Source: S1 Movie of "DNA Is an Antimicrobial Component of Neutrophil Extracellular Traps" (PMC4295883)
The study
The authors examine how neutrophils, including the extracellular traps they release, act against bacteria, and how Pseudomonas aeruginosa responds. Most of the work uses purified human neutrophils; some uses live imaging of infected mouse skin.

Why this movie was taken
It is part of the description of the skin infection in living, anaesthetised mice. The dorsal skin was exposed as a flap, the chemokine MIP-2 was injected into the skin about 30 min beforehand, and about 1×10^8 bacteria were then injected directly into the field of view. Blue: neutrophils, labelled by intravenous fluorescent anti-mouse GR-1 antibody. Red/orange: P. aeruginosa expressing the cherry fluorescent protein ChFP. The caption mentions no DNA dye for this movie. Single panel, spinning-disk confocal intravital microscopy, 20× water objective. Scale bar 49 µm. Frame interval, total duration and time since injection are not stated; no clock is printed.

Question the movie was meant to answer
How do neutrophils behave in living skin when P. aeruginosa is present, and how, if at all, do they interact with the bacteria?

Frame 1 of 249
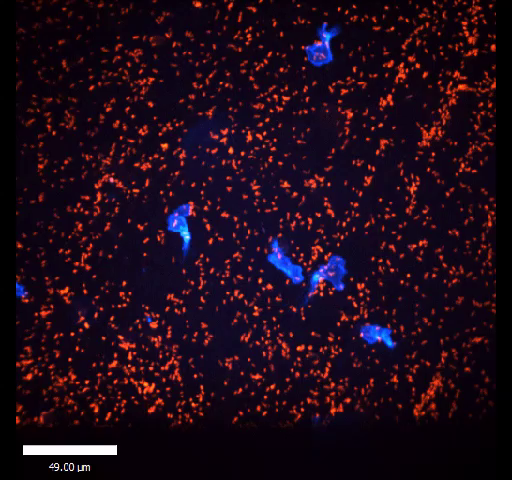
Neutrophils recruited into living mouse skin are meeting a dense, freshly injected population of *P. aeruginosa*. MIP-2, a ligand for the chemokine receptor CXCR2, is known to draw neutrophils out of dermal venules. In the tissue they crawl by pushing out an actin-rich front and contracting a myosin-driven rear, the uropod, and they kill bacteria by phagocytosis, by degranulation and sometimes by releasing DNA traps. The movie asks which of these behaviours appear here.

The bacteria vastly outnumber the phagocytes: ChFP marks well over a thousand mostly separate rods, against five whole neutrophils and one at the edge. Some rods crowd into bands, probably along matrix fibres or tissue planes. The neutrophils already look activated and polarised, about 15–25 µm long, several with a broad, ruffled body and a narrow tail. Anti-GR-1 is brightest in some of these tails, as expected if the bound surface antigen is swept rearward during crawling, though one frame cannot show movement.

ChFP spots lie within several neutrophil outlines, so uptake has probably begun, but bacteria above or below the cell could give the same overlap. No trap can be identified: GR-1 antibody reports surface membrane, and without a DNA dye a wispy tail is better read as a uropod.

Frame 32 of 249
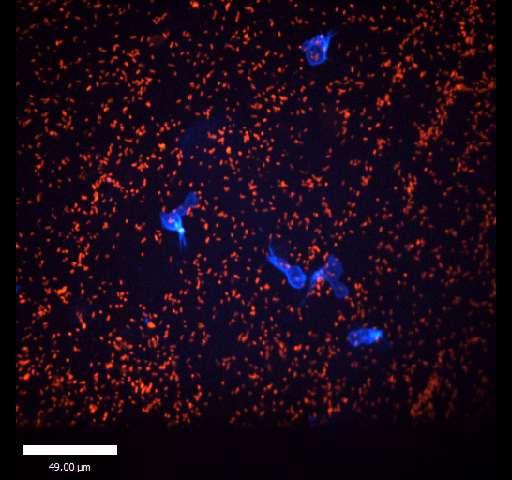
The neutrophils are crawling and reshaping while most bacteria stay put, so the phagocytes are making most of the contacts. Most ChFP rods keep the same pattern across the tissue, probably held by matrix or lodged in tight spaces. A minority do move: faint curved streaks about 6–10 µm long appear for a single frame among the still rods and are gone in the next. *P. aeruginosa* swims with a polar flagellum along curved, looping paths (PMC3909247), so these are most likely free swimmers smeared during the exposure.

The lowest neutrophil has advanced about 6 µm with its GR-1-bright end trailing, which supports the earlier reading of that end as a uropod. The left central neutrophil has pushed out a dim lobe, about 7 µm long, opposite its bright tail. The adjacent pair have each extended a rounded lobe while keeping thin rear strands, probably stretched membrane still attached to matrix. The uppermost cell has drawn in much of its tail. Such fronts are normally driven by actin assembly.

ChFP spots stay within the moving lowest cell, favouring carried bacteria, internalised or surface-bound, over chance overlap. Neutrophils still sit among many untouched rods, with no obvious local clearance.

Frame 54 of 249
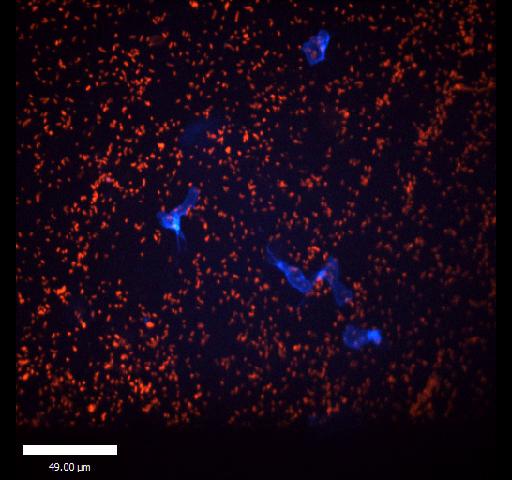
The neutrophils are still crawling in place-to-place steps: the front extends first, while the rear lags and has to be pulled free. The lowest cell's front lobe advances about 3 µm while its GR-1-bright rear barely moves, leaving a narrow waist. It may be squeezing through a gap in the matrix, with myosin contraction yet to bring the uropod forward, but no fibre is visible to confirm this.

In the adjacent pair, the right-hand cell lengthens its dim front lobe by about 3 µm away from its partner. Its thin rear strand dims but stays in the same place in the tissue, so it is probably stuck to matrix and paying out membrane while the front moves on. The left-hand cell moves up behind it, crossing close to that strand and trailing frayed strands of its own. Their outlines nearly touch, though this need not be signalling between them. The uppermost cell finishes withdrawing its tail spike.

ChFP spots persist within several neutrophils, so any ingested bacteria still hold fluorescent protein. Surrounding rods keep their pattern; their dimming and blur toward the lower tissue fits focal drift or bleaching better than killing.

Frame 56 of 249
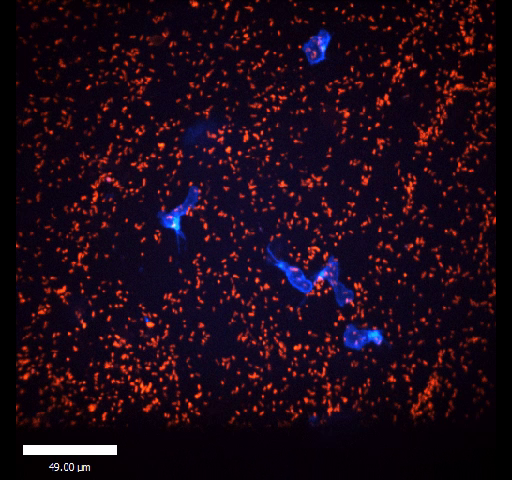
The neutrophils did not measurably move or reshape over these two frames. The lowest cell keeps its front lobe, narrow waist and GR-1-bright uropod, and the left cell of the adjacent pair still trails its thin rear strands, so crawling is slow relative to this interval.

The bacteria across the lower tissue return to sharp, bright rods in their earlier pattern in a single frame step. That rules out bleaching or killing as the main cause of the earlier dimming, because neither would reverse so quickly; the focal plane had drifted and was restored. The ChFP population there is therefore still largely in place, with no sign of mass clearance.

With focus restored, discrete ChFP spots stand out inside the GR-1 outlines of the lowest cell, both cells of the pair and the uppermost cell. Their sharpness places them near the same depth as the cells, which modestly strengthens the case for phagocytosed bacteria, probably in phagosomes, though rods stuck to the upper or lower surface remain possible.

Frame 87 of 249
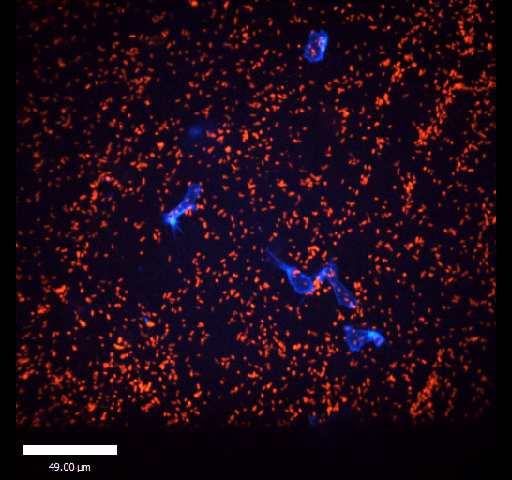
The neutrophils are mostly remodelling in place, with local extension and retraction but little net travel. The left central cell gives the clearest rear retraction: its side lobe is withdrawn and its trailing strands shorten by several micrometres, while its front edges forward only slightly, leaving a slimmer cell. Myosin contraction and release of rear attachments would probably produce this.

In the pair, the right-hand cell's front narrows and advances about 3 µm, carrying a ChFP spot near its tip, while its own thin rear strand remains where it was. The left-hand cell broadens and its GR-1-bright rear slides forward about 4–5 µm, yet the far end of its long rear strand stays put, so the strand is being stretched from a fixed anchor. The lowest cell's front becomes angular with a small new protrusion, but its GR-1-bright uropod curves without following. Its leading edge may be probing or stalled.

ChFP spots persist inside the outlines, while most surrounding rods hold their pattern; single-frame curved streaks keep appearing between them, so a swimming minority is still free. These neutrophils therefore appear to interact with bacteria locally, without visible clearance. A neutrophil at another depth becomes more compact and brighter, perhaps by moving toward focus.

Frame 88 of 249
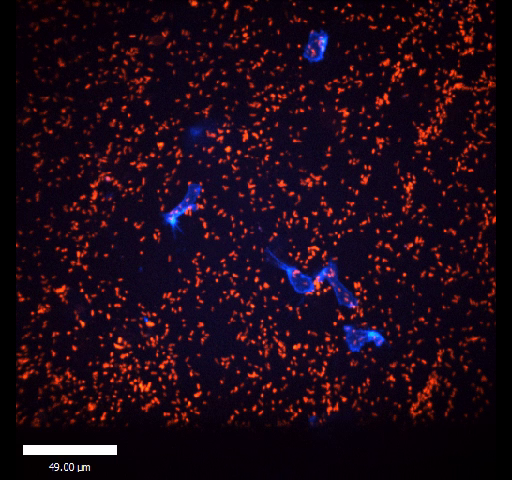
The neutrophils did not visibly crawl or reshape over this single frame. The left-hand cell of the pair keeps its long rear strand, its partner keeps its narrowed front, and the lowest cell keeps its curved, GR-1-bright uropod. The remodelling since frame 56 was therefore probably built up over many frames, though without a known interval it cannot be given a speed.

The bacteria are equally still. Rods in the tissue and ChFP spots within the neutrophil outlines hold their positions, which fits *P. aeruginosa* that are mostly trapped or attached rather than swimming. A small cluster of rods remains wedged where the pair nearly touch. Both cells may be engaging it, but neither visibly takes up a rod here, and nothing resembling a released trap appears.

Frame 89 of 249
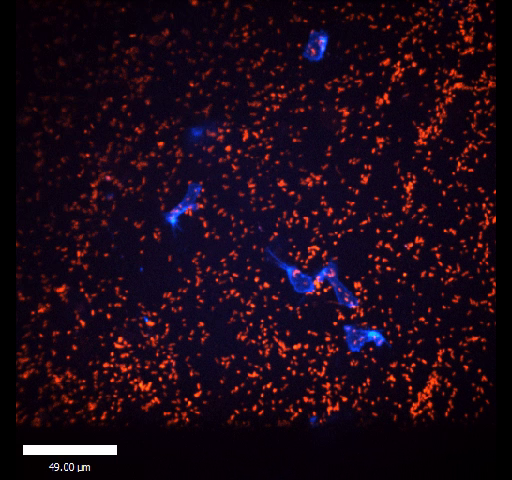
The neutrophils did not measurably crawl or reshape over this single frame. The left central cell keeps its front and the ChFP spots along its body. Its thin rear strands look slightly fainter, but that is too small a change to call retraction. The pair and the lowest cell also hold their shapes.

A *P. aeruginosa* does move here: a curved ChFP streak nearly 10 µm long appears beside the front of the pair's right-hand cell, where no rod lay one frame earlier. It is probably a swimmer smeared during the exposure, passing close to a neutrophil without visibly being caught.

The fixed rods toward the upper left dim and blur together while keeping their arrangement, and those near the lowest cell become sharper. Killing or dispersal would not act on so many scattered bacteria at once, most of them far from any neutrophil, so the tissue has probably tilted in depth, as living skin does with breathing or muscle tone.

The neutrophil at another depth becomes slightly more distinct as nearby rods blur, so it probably lies on the side toward which the plane moved. Its earlier brightening, which I suggested might be cell movement, could therefore also be tissue shift.

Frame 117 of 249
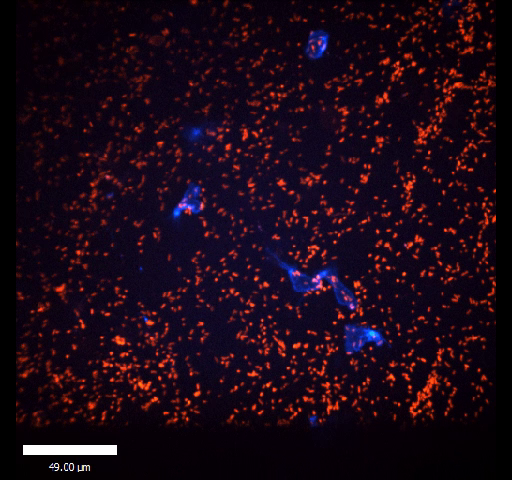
The neutrophils are bringing their membranes over stationary bacteria, the clearest sign so far of active engagement. In the pair, the left-hand cell's front spreads around the small rod cluster wedged between the two cells. The rods barely shift, but GR-1 signal increasingly overlaps them. This fits a phagocytic cup, probably actin-driven, although membrane lying over the rods would look similar and closure is not resolved. Its rear strand dims but remains, so the cell is probably still tethered.

The left central cell sends out a new lobe from the flank facing the pair, over neighbouring rods, and draws its rear in by about 5 µm, becoming broad and triangular. Its older front, pointing elsewhere, has stopped advancing, so the cell now holds two competing protrusions and may be starting to turn toward bacteria or its neighbours. The lowest cell's front lobe fills out and obscures its former waist, yet its uropod stays put, so it is spreading rather than travelling.

Beyond these contacts, most ChFP rods keep their pattern, with occasional swimmers streaking between them, so there is still no visible wider clearance. A faint GR-1 patch at the upper right edge may be another neutrophil arriving or coming into focus.

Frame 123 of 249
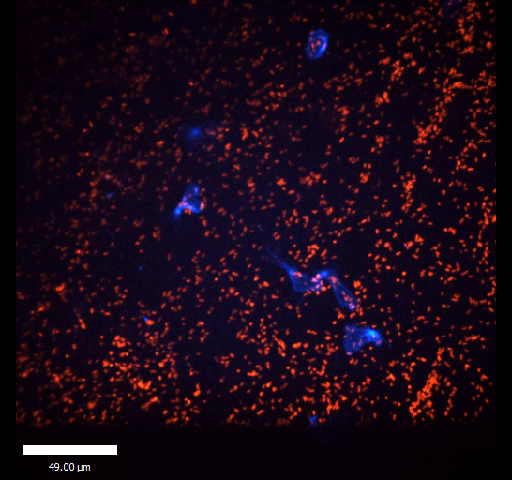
The neutrophils hold their positions and broad shapes over these six frames, so the membrane spreading seen at frame 117 has not visibly progressed. In the pair, the left-hand cell still overlaps the wedged rod cluster and keeps its faint rear strand. No rod is seen being drawn inward, so closure of a phagocytic cup remains unproven.

The *P. aeruginosa* across most of the tissue, except around and beyond the lowest cell, fade within about two frames. By frame 123 they have partly recovered, least so toward the upper left, in the same arrangement. A few small GR-1-positive specks sharpen while the rods blur, then soften as the rods return. Killing or loss of ChFP would not reverse this way, so the tissue shifted in depth again. The specks are probably shed neutrophil membrane or antibody aggregates at another level.

ChFP spots over the left central neutrophil fade and recover with the surrounding rods. That transient dimming is therefore not evidence of digestion, and it leaves open whether these bacteria are inside the cell or on its surface.

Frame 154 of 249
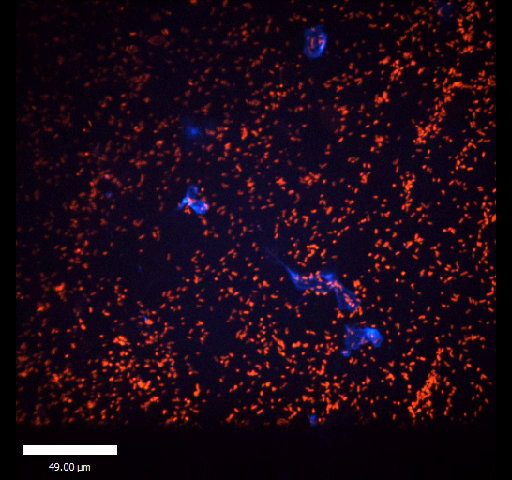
The neutrophils keep working on the bacteria within reach, reshaping gradually rather than migrating. The left central cell pushes its newer lobe about 3 µm toward the pair and draws its GR-1-bright rear in by about 6 µm, leaving only a faint strand. Its older front remains but does not advance. Extension is thus favouring the new side, as in a neutrophil choosing between two fronts; actin-driven extension and myosin contraction are probably coupled here.

In the pair, the left-hand cell's membrane now fills more of the gap, and the two outlines merge at this resolution. The wedged ChFP rods, compact at frame 123, become spread along the cell body while rods outside hold their pattern. The amount of ChFP in the gap hardly changes, so these are redistributed rods, not new arrivals. That favours bacteria being engulfed or dragged by membrane over passive overlap, although closed phagosomes are still not resolved. The rear strand remains, so the cell still looks tethered.

The uppermost cell extends its far end about 2 µm, and the rods inside its GR-1 rim rearrange, again consistent with uptake. The lowest cell makes a small front protrusion while its uropod stays put. No wider clearance or trap-like release is evident.

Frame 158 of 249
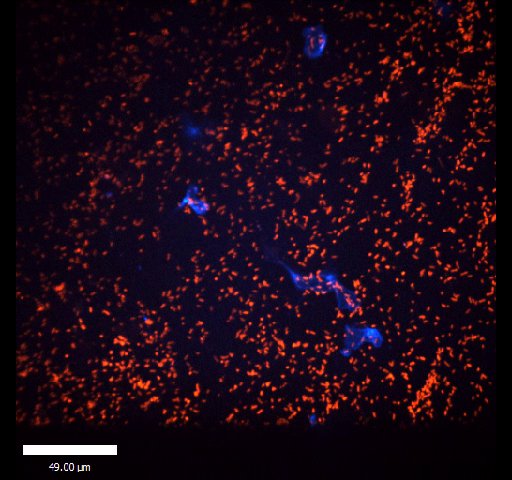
The neutrophils stay put and keep their shapes over these four frames, so the remodelling up to frame 154 was slow relative to this interval. The left-hand cell of the pair is still anchored by its thin rear strand, and the lowest cell keeps its spread front and GR-1-bright uropod.

The bacteria on the pair hold the spread arrangement seen at frame 154. Several ChFP rods line the lower margin of the left-hand cell and others sit within its partner, so the rearrangement is stable and not frame-to-frame flicker. The row along the margin would fit rods bound at the membrane as well as rods in peripheral phagosomes, so engulfment remains unproven.

Almost all other *P. aeruginosa* stay fixed, but a few are travelling. Several elongated ChFP streaks, roughly 6–10 µm long, appear for one frame each, including a curved one about 8 µm from the uppermost neutrophil at frame 158. Swimming bacteria smeared during the exposure fit best; passive drift would carry neighbouring rods along too. The motile minority therefore passes close to neutrophils as well as far from them.

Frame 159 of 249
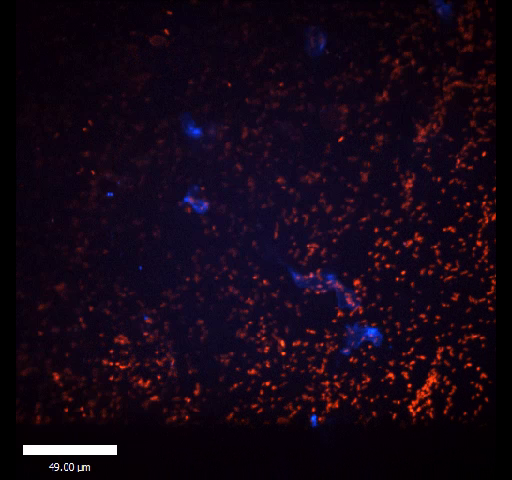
The neutrophils and most bacteria did not visibly move in this single frame; the tissue shifted in depth again, more widely than before. ChFP rods dim and blur from the upper left across the centre, yet keep their arrangement, while those toward the lower right stay sharper. A tilt of living skin explains that gradient better than simultaneous killing.

The shift gives a glimpse of another level. There the off-plane neutrophil and small GR-1 specks sharpen, but few crisp rods appear, including one already present at frame 158. Most *P. aeruginosa* in this part therefore probably occupy a thin layer, perhaps a tissue plane opened by the injection, with that neutrophil mainly outside it.

The uppermost neutrophil and the left central cell's rear strand fade with their surroundings, so neither is evidence of lysis or retraction. The pair and lowest cell keep their shapes and associated rods. The curved ChFP streaks of frame 158 are gone, as expected for swimmers that leave between frames, although the blur would hide faint ones.

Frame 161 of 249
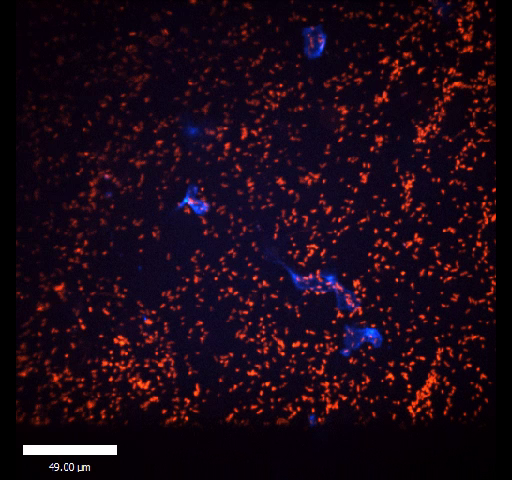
The infected tissue settles back to its former depth over two frames, and the bacterial population returns with it. ChFP rods across the upper and central skin sharpen in their earlier arrangement, confirming that the dimming was neither killing nor dispersal. As they return, the off-plane neutrophil, the small GR-1 specks and the upper-right GR-1 patch fade, supporting a thin bacterial layer with some neutrophil material at another level. The patch noted at frame 117 was therefore more likely coming into focus than arriving.

The neutrophils show no clear crawling or reshaping. The left central cell's rear strand and the pair's long tether reappear, so neither had retracted. The left central cell stayed distinct while the surrounding rods blurred, so it probably spans more depth than the bacterial layer. In the uppermost cell, rods sharpen together with its GR-1 rim. This places them at a similar depth and modestly favours uptake or tight binding, though phagosomes remain unresolved.

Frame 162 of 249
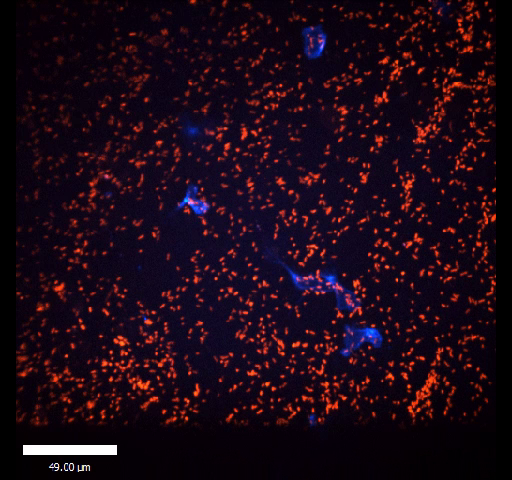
The skin finishes settling back to its earlier depth, and the neutrophils do not visibly move in this single frame. ChFP rods across the left tissue sharpen further in the same arrangement, continuing the recovery seen at frame 161, so this is not regrowth or arrival of *P. aeruginosa*. A few bacteria do move: about four curved ChFP streaks, up to roughly 10 µm long, appear among the still rods, one of them at the margin of the lowest neutrophil. They are probably swimmers, one passing a phagocyte without any visible capture.

The left central neutrophil keeps its side lobe, body and short GR-1-bright rear. ChFP spots along its body and at the base of the rear stand out more clearly as the neighbouring rods sharpen, so at least some of them probably lie at the bacterial layer's depth. That fits rods engulfed or bound by the cell, but does not tell the two apart.

The tissue beside and behind this neutrophil stays poor in rods even with focus regained, so the gap is probably real at this depth. Uneven spread of the injection or dense matrix could explain it, and nothing here shows the cell emptying it.

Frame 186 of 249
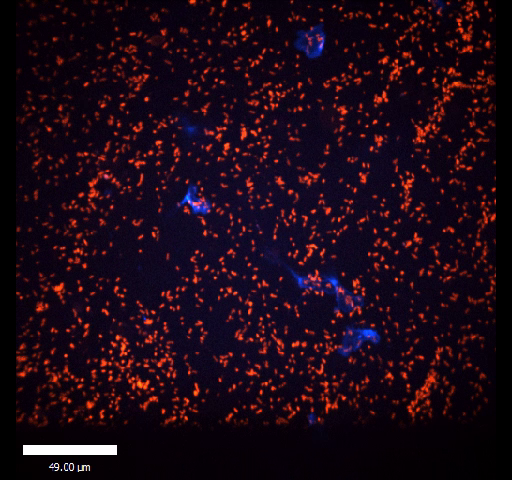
The neutrophils keep remodelling around nearby bacteria while staying almost in place. The uppermost cell pushes out a dim new lobe, which appears around frame 174 and reaches about 4 µm by frame 186, opposite its GR-1-bright rim. It has probably re-polarised, with actin driving the new front. The lowest cell's uropod, long stationary, now draws in its hooked tip by a few micrometres as the opposite lobe edges forward slightly, as myosin contraction would produce.

In the pair, the right-hand cell shows the most cup-like contact so far. Its front bulges around a ChFP spot that lay at its edge at frame 162, so that by frame 186 a dim GR-1 rim surrounds the spot, and a small knob starts toward rods at its lower margin from about frame 184. Membrane closing around a bacterium would fit, though depth could mimic it. Rods deeper in this cell become a dimmer, less rod-like patch while free rods beside it stay sharp; a phagosome or their shifting depth could explain that, and neither demonstrates killing. The left-hand cell's body shifts slightly toward its partner, but its faint tether persists.

Most rods beyond these contacts keep their pattern, with single-frame swimmers among them, so neither wider clearance nor a trap-like release is visible.

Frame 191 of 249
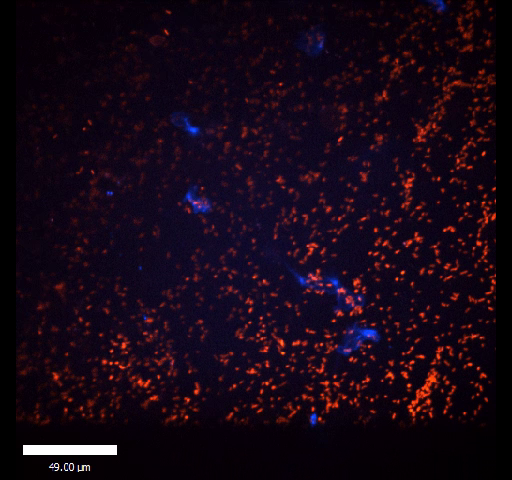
The infected skin tilts in depth in two quick steps over these five frames, revealing how neutrophils and bacteria are layered. ChFP rods from the upper left to the centre blur without changing arrangement, while rods around the lowest cell stay sharp, so this is neither killing nor clearance.

The off-plane neutrophil now resolves into a dim rounded lobe joined to a compact, GR-1-bright end, probably its uropod. It is polarised like the others yet has no clear ChFP spots inside, as expected if it lies mostly outside the bacterial layer. The GR-1 patches at the upper right and lower edges brighten too, so more neutrophil material lies at this level.

In the left central cell, several ChFP spots stay crisp while neighbouring free rods blur. Those bacteria therefore sit at the cell's depth, which favours uptake or tight binding, though a few isolated rods also sharpen here. Spots in the pair's right-hand cell become distinct again, so their dimming at frame 186 was probably a depth change rather than digestion. The uppermost cell's dim lobe fades with its surroundings and need not have retracted.

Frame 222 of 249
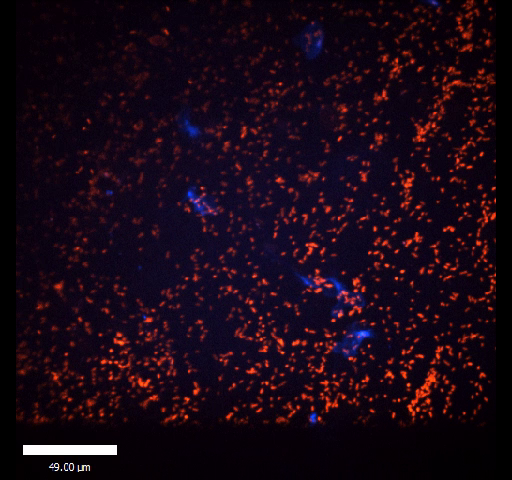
The neutrophils keep probing and handling bacteria in place, each extending and retracting while travelling little. In the pair, the right-hand cell enlarges the knob at its lower margin into a lobe a few micrometres long, clearly extended by about frame 206, and rods there now lie within or against GR-1-positive membrane. An actin-driven phagocytic pseudopod would fit, but closure is not resolved. Its partner's tether shortens by a few micrometres without fully detaching.

The left central cell completes a turn. It withdraws its old front, extends the newer lobe 3–4 µm toward the pair with ChFP rods along it, and its GR-1-bright end now trails that lobe. Its long axis has swung by roughly a right angle since its elongated phase near frame 54. Bacteria or its neighbours may have attracted it, but nothing here reports the cue. The lowest cell draws in its uropod by a similar distance, probably by myosin contraction.

The uppermost cell's dim lobe stays faintly visible, and its rim regains nearly its earlier length as the tissue returns in depth, so it has not clearly reshaped.

As the skin returns, free rods sharpen in their old pattern and the off-plane neutrophil blurs. Wider clearance and trap-like release remain absent.

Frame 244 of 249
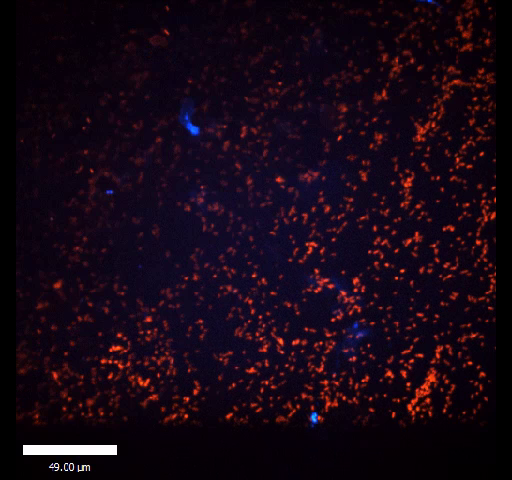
The neutrophils keep adjusting locally until about frame 240, then the skin swings in depth, first one way and then sharply the other. The uppermost cell extends its dim lobe a further 3 µm or so, away from its GR-1-bright rim. The left central cell's new front advances slightly and becomes crowded with ChFP rods. In the pair, the right-hand cell's lower lobe rounds out around its rods, as expected if membrane is enclosing them, though closure is unresolved.

Around frames 241–243 the rods at the upper left sharpen and the off-plane neutrophil fades. By frame 244 this reverses: GR-1 signal from the uppermost, left central and paired cells almost vanishes, and the lowest cell breaks into patches. Lysis is unlikely, because the off-plane neutrophil simultaneously sharpens into a bright, curved, polarised cell, without clear ChFP spots. Its bright end is where it was at frame 191, but its dim lobe now points in a clearly different direction and is longer, so this cell too has probably been steering its front.

The rods dim but hold their arrangement. Around the pair and lowest cell, many stay visible while GR-1 fades. Membrane and bacteria may lie at partly different depths, or the two signals may have been captured moments apart. Overlap alone is therefore weak evidence for uptake.

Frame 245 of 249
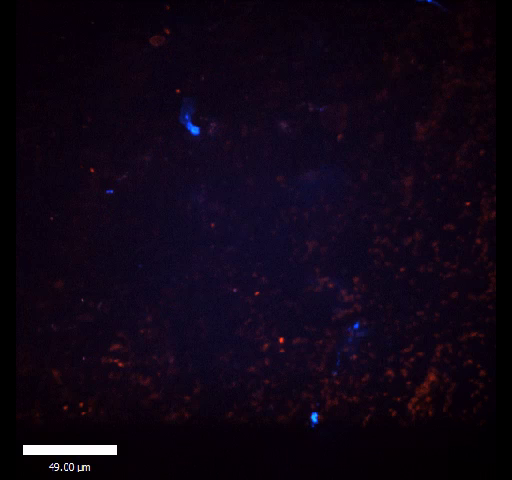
The skin has moved out of the bacterial layer, exposing a neighbouring level that holds neutrophils but few bacteria. Nearly all ChFP rods dim and blur in one frame, still in their old arrangement, so this is not mass killing. Only a handful of scattered rods are crisp here. The off-plane neutrophil stays bright and polarised, again without clear ChFP spots, probably because it meets few bacteria at this depth.

GR-1 signal had mostly dropped by frame 244, and the rods follow only now. This favours the two signals having been captured moments apart during the shift, so the frame 244 mismatch should not count against uptake.

The lowest neutrophil reaches into this level: its GR-1-bright spot sharpens and a thin, beaded strand about 10 µm long resolves below it, faintly visible one frame earlier. It is probably a membrane tether or retraction fibre. Without a DNA dye, it cannot be called a trap.

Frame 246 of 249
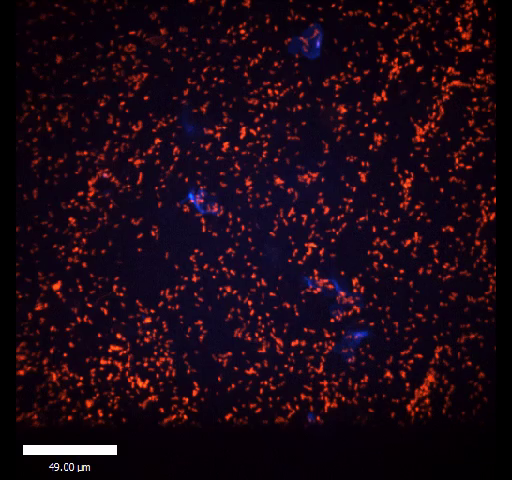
The skin springs back to the bacterial layer in one frame, and the neutrophils and *P. aeruginosa* reappear together, essentially where they were. ChFP rods are again sharp and dense in their old pattern, too fast for regrowth or fresh arrival, so the loss at frames 244–245 was a depth shift. The return of GR-1 outlines on the uppermost, left central, paired and lowest cells likewise rules out lysis.

The uppermost cell keeps its dim lobe opposite the GR-1-bright rim, so that extension was real remodelling. ChFP rods sharpen within it and the left central cell as their membranes return, which fits uptake or tight binding, but closed phagosomes remain unresolved.

The off-plane neutrophil fades to a blur and the lowest cell's beaded strand is lost from view, placing both mainly at the other level; the strand need not have retracted. The rod-poor area beside the left central cell persists among crisp rods, but the bacterial population as a whole shows no visible clearance.

